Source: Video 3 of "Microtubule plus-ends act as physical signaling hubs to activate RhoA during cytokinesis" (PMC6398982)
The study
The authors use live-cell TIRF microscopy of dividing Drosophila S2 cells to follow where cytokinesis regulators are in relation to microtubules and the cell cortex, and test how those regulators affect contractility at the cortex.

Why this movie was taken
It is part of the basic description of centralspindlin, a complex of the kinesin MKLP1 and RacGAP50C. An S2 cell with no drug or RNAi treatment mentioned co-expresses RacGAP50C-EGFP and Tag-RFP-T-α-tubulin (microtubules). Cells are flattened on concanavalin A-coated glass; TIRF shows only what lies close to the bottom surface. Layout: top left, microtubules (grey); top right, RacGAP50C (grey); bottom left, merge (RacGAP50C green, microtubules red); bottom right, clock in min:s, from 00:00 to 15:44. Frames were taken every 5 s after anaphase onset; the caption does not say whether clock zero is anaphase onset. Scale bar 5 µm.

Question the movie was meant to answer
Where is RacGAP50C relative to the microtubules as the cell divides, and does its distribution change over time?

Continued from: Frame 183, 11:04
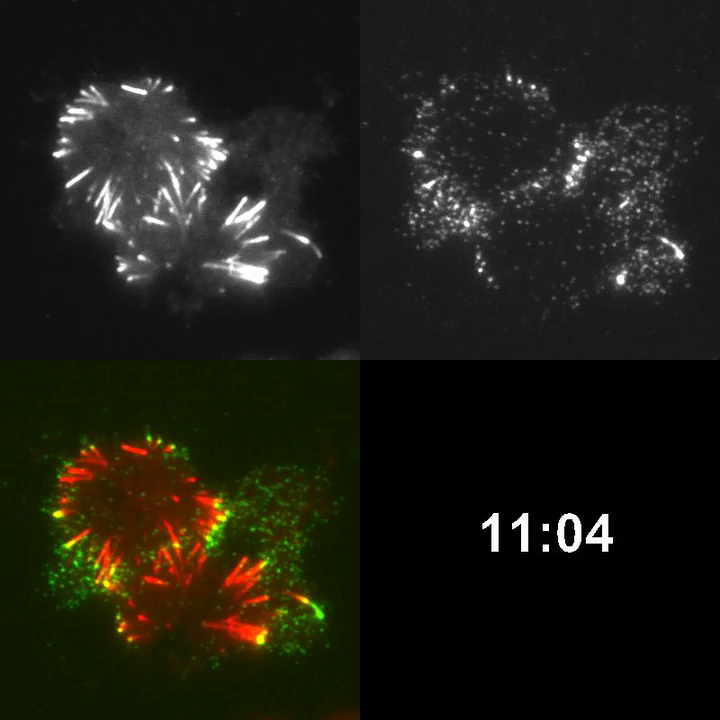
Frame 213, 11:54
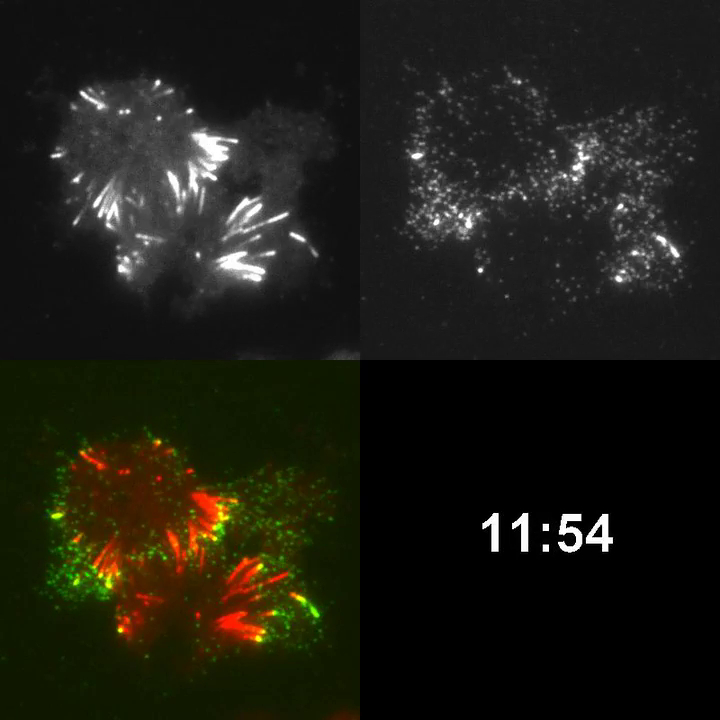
The asters are becoming biased toward the equator: the upper aster loses most of its poleward microtubules while those on the interaster flanks persist or thicken. Its poleward rim thins from about 11:19, leaving a few segments and dots by 11:54, and several RacGAP50C caps there dim. On the flank facing the distant lobe, meanwhile, microtubules gather into a dense wedge. Stabilization near equatorial centralspindlin could explain this. It is not a simple matter of capping, though, because some wedge microtubules extend past the brightest RacGAP50C with little of their own, and at least one capped poleward end survives.

Between the asters, RacGAP50C puncta form a broader, more continuous arc joining the flanks. The lower aster's inner fan largely disappears by 11:44, yet the arc remains, so that fan is not needed to hold it; membrane binding or the upper aster's ends could do so. On the lower aster's outer side, the thick bundle splays into separate microtubules, yet RacGAP50C at its outer ends stays nearly as bright, so a tight bundle is not needed to keep the enrichment there.

On the isolated peripheral microtubule, RacGAP50C splits into two patches, one at the tip and one on the bright inner stretch. No furrow is evident.

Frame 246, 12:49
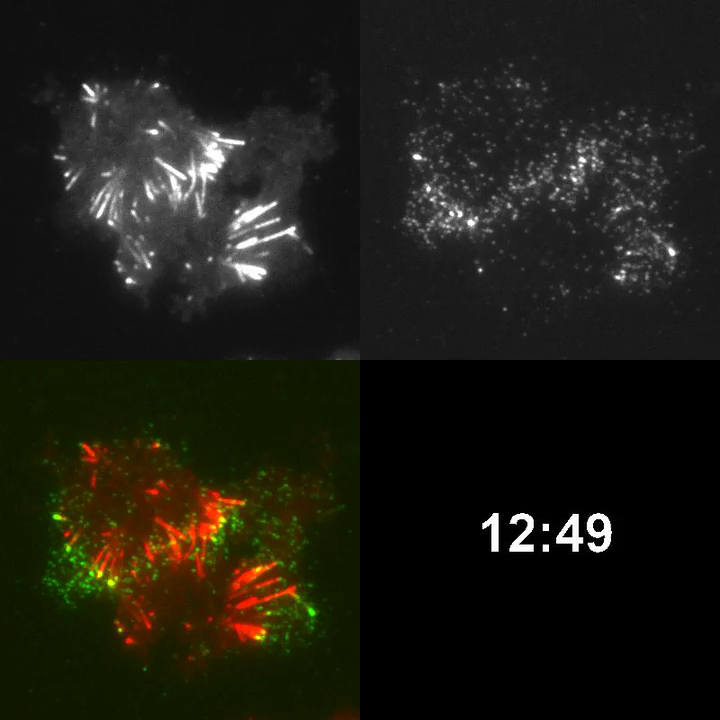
Centralspindlin is now joining its two flank accumulations into a band across the basal cortex between the asters. From about 12:29, RacGAP50C puncta thicken along the former arc, and by 12:49 they run almost continuously from flank to flank, though still more densely at the ends. Facing the distant lobe, the compact tip clusters loosen into a broader field of puncta even though microtubules still converge there. Complexes delivered or captured at tips have probably moved onto the neighbouring membrane, although direct recruitment from the cytoplasm could also fill the band. The underside of the central spindle entering the TIRF field could add to its middle, but the signal there stays punctate. Upper-aster microtubules end along much of it, whereas the lower aster's inner side stays sparse, so dense arrays from both sides are not needed here.

A microtubule from the lower aster grows out to meet the inner end of the isolated peripheral one by about 12:44. The peripheral microtubule's outer stretch dims but still runs to its RacGAP50C tip spot, while the inner RacGAP50C patch fades. This spot is therefore still associated with tubulin and does not show that the membrane alone can hold it. A poleward cap persists, so equatorial selection remains incomplete. No furrow is evident.

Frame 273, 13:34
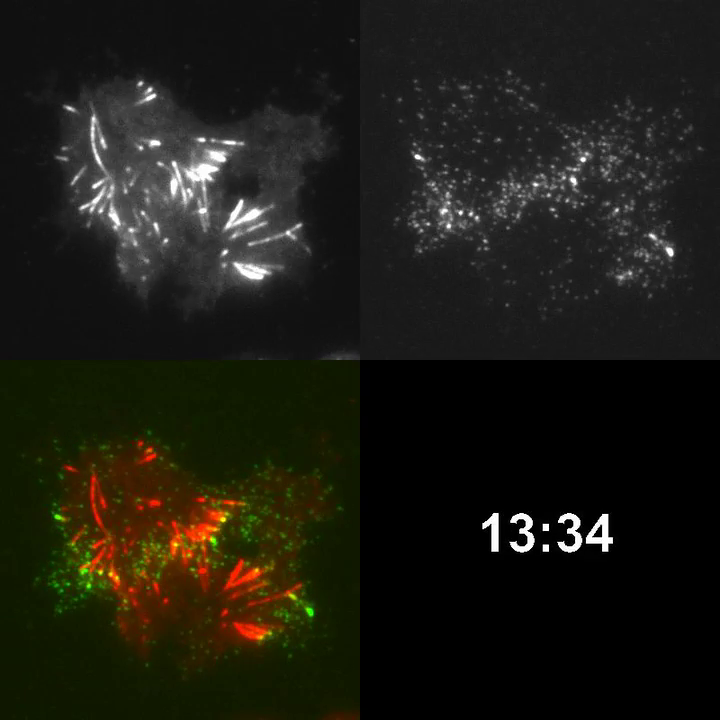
Centralspindlin now forms a continuous equatorial band on the basal cortex, and it is becoming more even along its length. RacGAP50C puncta thicken through the middle of the band between 12:49 and 13:34, while the brightest tip clusters on the flank away from the distant lobe loosen into scattered puncta. The band holds although the upper aster's microtubules ending there thin and re-form within seconds, so the pattern outlasts its individual microtubules. Membrane-bound complexes, topped up as new tips arrive, would explain this; exchange with cytoplasm is also possible.

On the upper aster's outer side, a short segment becomes a long, curved microtubule or bundle by 13:24, its inner end reaching toward the equatorial flank. It carries little RacGAP50C, so being a visible cortical microtubule is not enough for recruitment. It may have grown, or settled into the TIRF field.

Beneath the lower aster's centre, where few microtubules now touch the membrane, sparse puncta are starting to return although overall RacGAP50C signal is falling. Clearing may therefore need continued microtubule contact. The lower aster's thick outward bundles persist, and bright clusters remain near that margin, so RacGAP50C is still not exclusively equatorial. No clear furrow has formed.

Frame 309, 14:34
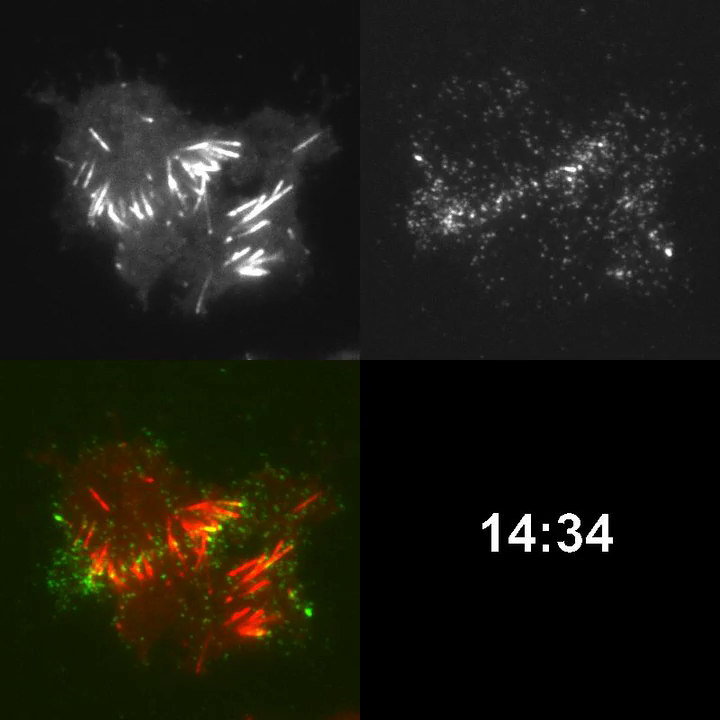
Centralspindlin's equatorial band is holding while the upper aster's cortical microtubules concentrate along it. The aster's poleward segments disappear by about 14:24, and its long curved microtubule shrinks to a short, poorly decorated segment. Short microtubules instead form a comb facing the band by 14:34, strengthening the equatorial bias noted earlier. RacGAP50C overlaps many of their outer ends, consistent with local stabilization, tip accumulation, or both.

The band narrows through its middle, while bright clusters re-form on the wedge facing the distant lobe. The more even distribution at 13:34 was therefore temporary, and tips probably still concentrate the cortical pool.

In that distant lobe, a microtubule appears by 13:54, changes orientation or is replaced by 14:04, and persists to 14:34 with little RacGAP50C, despite nearby puncta. Lasting tens of seconds at the cortex is thus not enough for strong recruitment. The lower aster's outward bundles and non-equatorial RacGAP50C clusters persist, and no clear furrow is visible.

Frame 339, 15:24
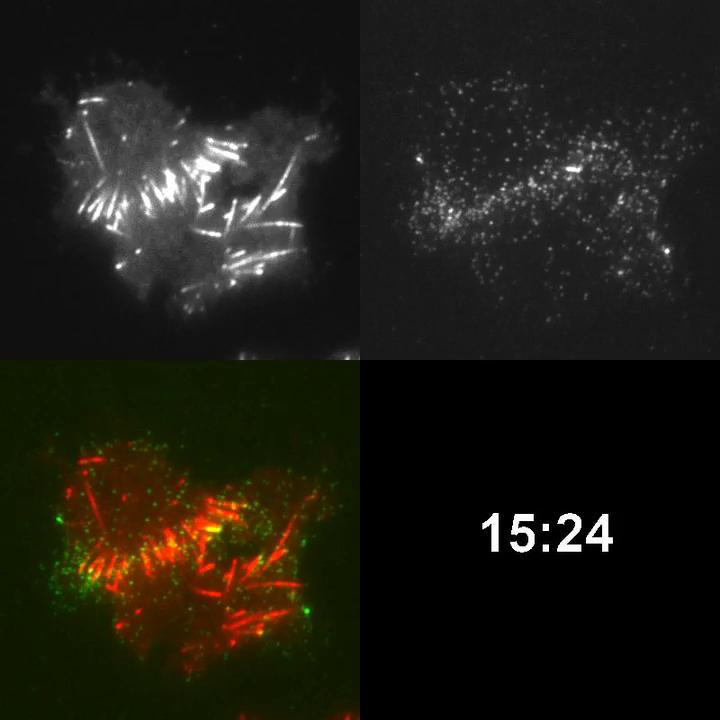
Centralspindlin's equatorial band is now matched by a nearly continuous palisade of upper-aster microtubules ending along it. The comb seen at 14:34 fills the space between the flanks by about 14:59 and its microtubules thicken through 15:14, while RacGAP50C forms a narrow band at their outer ends, somewhat more even than before. Local stabilization by centralspindlin and delivery along these microtubules could reinforce each other, though the order is not resolved. One compact RacGAP50C cluster on the wedge facing the distant lobe persists. A smaller one on a mid-band microtubule wedge brightens around 15:09, then fades by 15:19, while the opposite flank's patch loosens.

The lower aster reorganizes differently: its short bundles give way to longer, crossing microtubules, some reaching toward the distant lobe, and by 15:24 a few short ones lie nearer the equator. Most carry little RacGAP50C, so the band still does not mirror microtubule density. The bright RacGAP50C spot at that aster's outer margin, left from the old peripheral cap, persists with only a trace of tubulin, so membrane binding may now help hold it.

Poorly decorated microtubules also return on the upper aster's poleward side, so their disappearance by 14:24 was temporary and the equatorial bias is incomplete. No clear furrow is visible.

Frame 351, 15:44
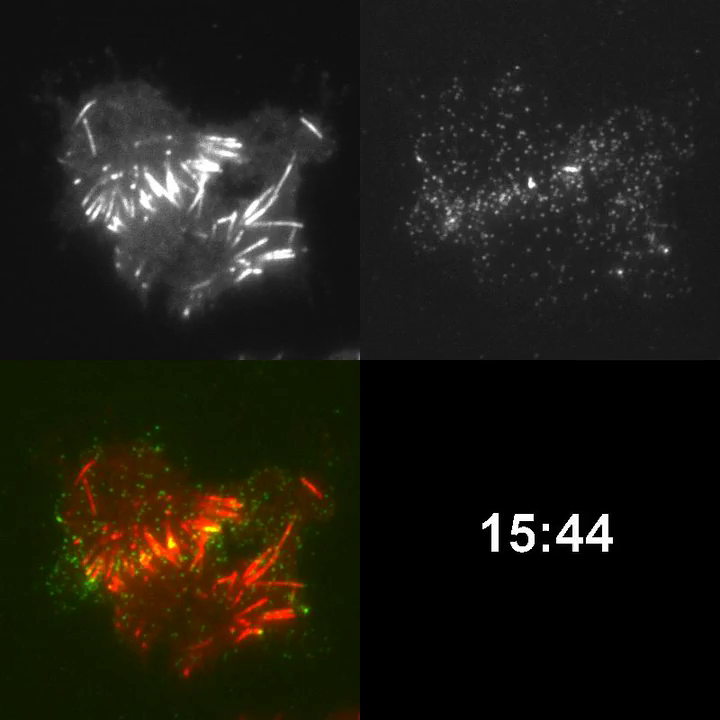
Centralspindlin is condensing within its equatorial band where upper-aster microtubules bundle. The small mid-band focus that brightened and faded around 15:09 nearly doubles in signal between 15:29 and 15:34, becoming a compact cluster that persists to 15:44. It has kept to the same place on a microtubule wedge throughout, so this is renewed growth at an established site and does not show whether bundling or clustering came first. MKLP1-driven accumulation on aligned plus ends would fit, and the cluster may help crosslink them: the neighbouring palisade draws into separate tapering wedges as it persists. The older cluster facing the distant lobe also remains, so the evenness seen at 15:24 was again temporary.

The lower aster rebuilds thick outward bundles and strengthens its bundle toward the distant lobe, where a microtubule also appears at the margin. These carry little RacGAP50C, so bundling alone does not predict enrichment.

By the end, centralspindlin has gone from dispersed cortical puncta, through microtubule tips, to an equatorial band combining tip clusters with surrounding cortical puncta. Some non-equatorial RacGAP50C remains. The adherent surface is within about 3% of its starting width along the band, so the movie shows patterning without showing contraction.

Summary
Centralspindlin helps tell a dividing cell where to contract: MKLP1 moves toward microtubule plus ends, and RacGAP50C can bind Pebble, which activates Rho1. In this cell, RacGAP50C starts as puncta across the basal cortex (00:00), while few microtubules touch it. Around 06:30, probably at anaphase onset, microtubules spread outward and RacGAP50C gathers at their outer ends. By 07:39 two asters have formed, many of their tips bright with RacGAP50C, and the membrane beneath them is losing puncta. By 10:04, RacGAP50C is enriched on both flanks between the asters, though poleward caps remain. A band joins the flanks by 12:49 and is continuous by 13:34, while sparse puncta begin to return beneath the lower aster. Upper-aster microtubules then become concentrated along the band, forming a palisade by 15:24, and by 15:44 two compact clusters sit on microtubule bundles in it. Delivery along microtubules, capture of membrane complexes and local stabilization of tips could all contribute; the movie does not separate them. No furrow forms: the adherent surface keeps nearly its starting width along the band.

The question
RacGAP50C occupies both the cortex and microtubules, and its distribution clearly changes. It is dispersed on the cortex at 00:00, concentrates at many astral tips while puncta persist beyond them (07:39), clears beneath the asters while enriching on the equatorial flanks (10:04), and forms an equatorial band (12:49) with tip clusters and surrounding puncta (15:44). The band does not simply mirror microtubule density, because thick lower-aster bundles carry little RacGAP50C late on.

The movie clearly answers where RacGAP50C is on the basal surface, but only partly for the whole cell, since most of the midzone probably lies above the TIRF field. It does not show how RacGAP50C moves, and it is one cell.

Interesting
1. Cortical RacGAP50C clears beneath both asters (07:39, 10:04). Tips may sweep or capture membrane complexes, or polar signals may release them. I am confident of the clearing, since the distant lobe keeps its density of puncta, but not of its cause. A modest return of puncta beneath the lower aster by 13:34, where few microtubules remain, suggests that clearing needs continued contact. Single-particle tracking, with motor-dead MKLP1 or acute microtubule depolymerization, would test this.

2. An isolated peripheral microtubule keeps a RacGAP50C cap far from the equator for minutes, even as its shaft loses most of its tubulin signal within 5 s (07:54). A dim microtubule still reaches the cap at 12:49; only late on (15:24) is the spot left with a mere trace of tubulin. Membrane binding may help hold it, but a microtubule just above the TIRF field is not excluded. Photobleaching the cap, and imaging at greater depth, would help; Pebble or Rho-activity reporters would show whether it signals.

3. Thick bundles late in the lower aster carry little RacGAP50C, while two bundles in the band carry compact clusters (15:44). Local Aurora B activity is a plausible cause: in companion movies, tip clusters of MKLP1 disperse after Aurora B inhibition but survive Polo inhibition. Plus-end stability is another. Neither is reported here; EB1 co-imaging and acute Aurora B inhibition in RacGAP50C-expressing cells could distinguish them.

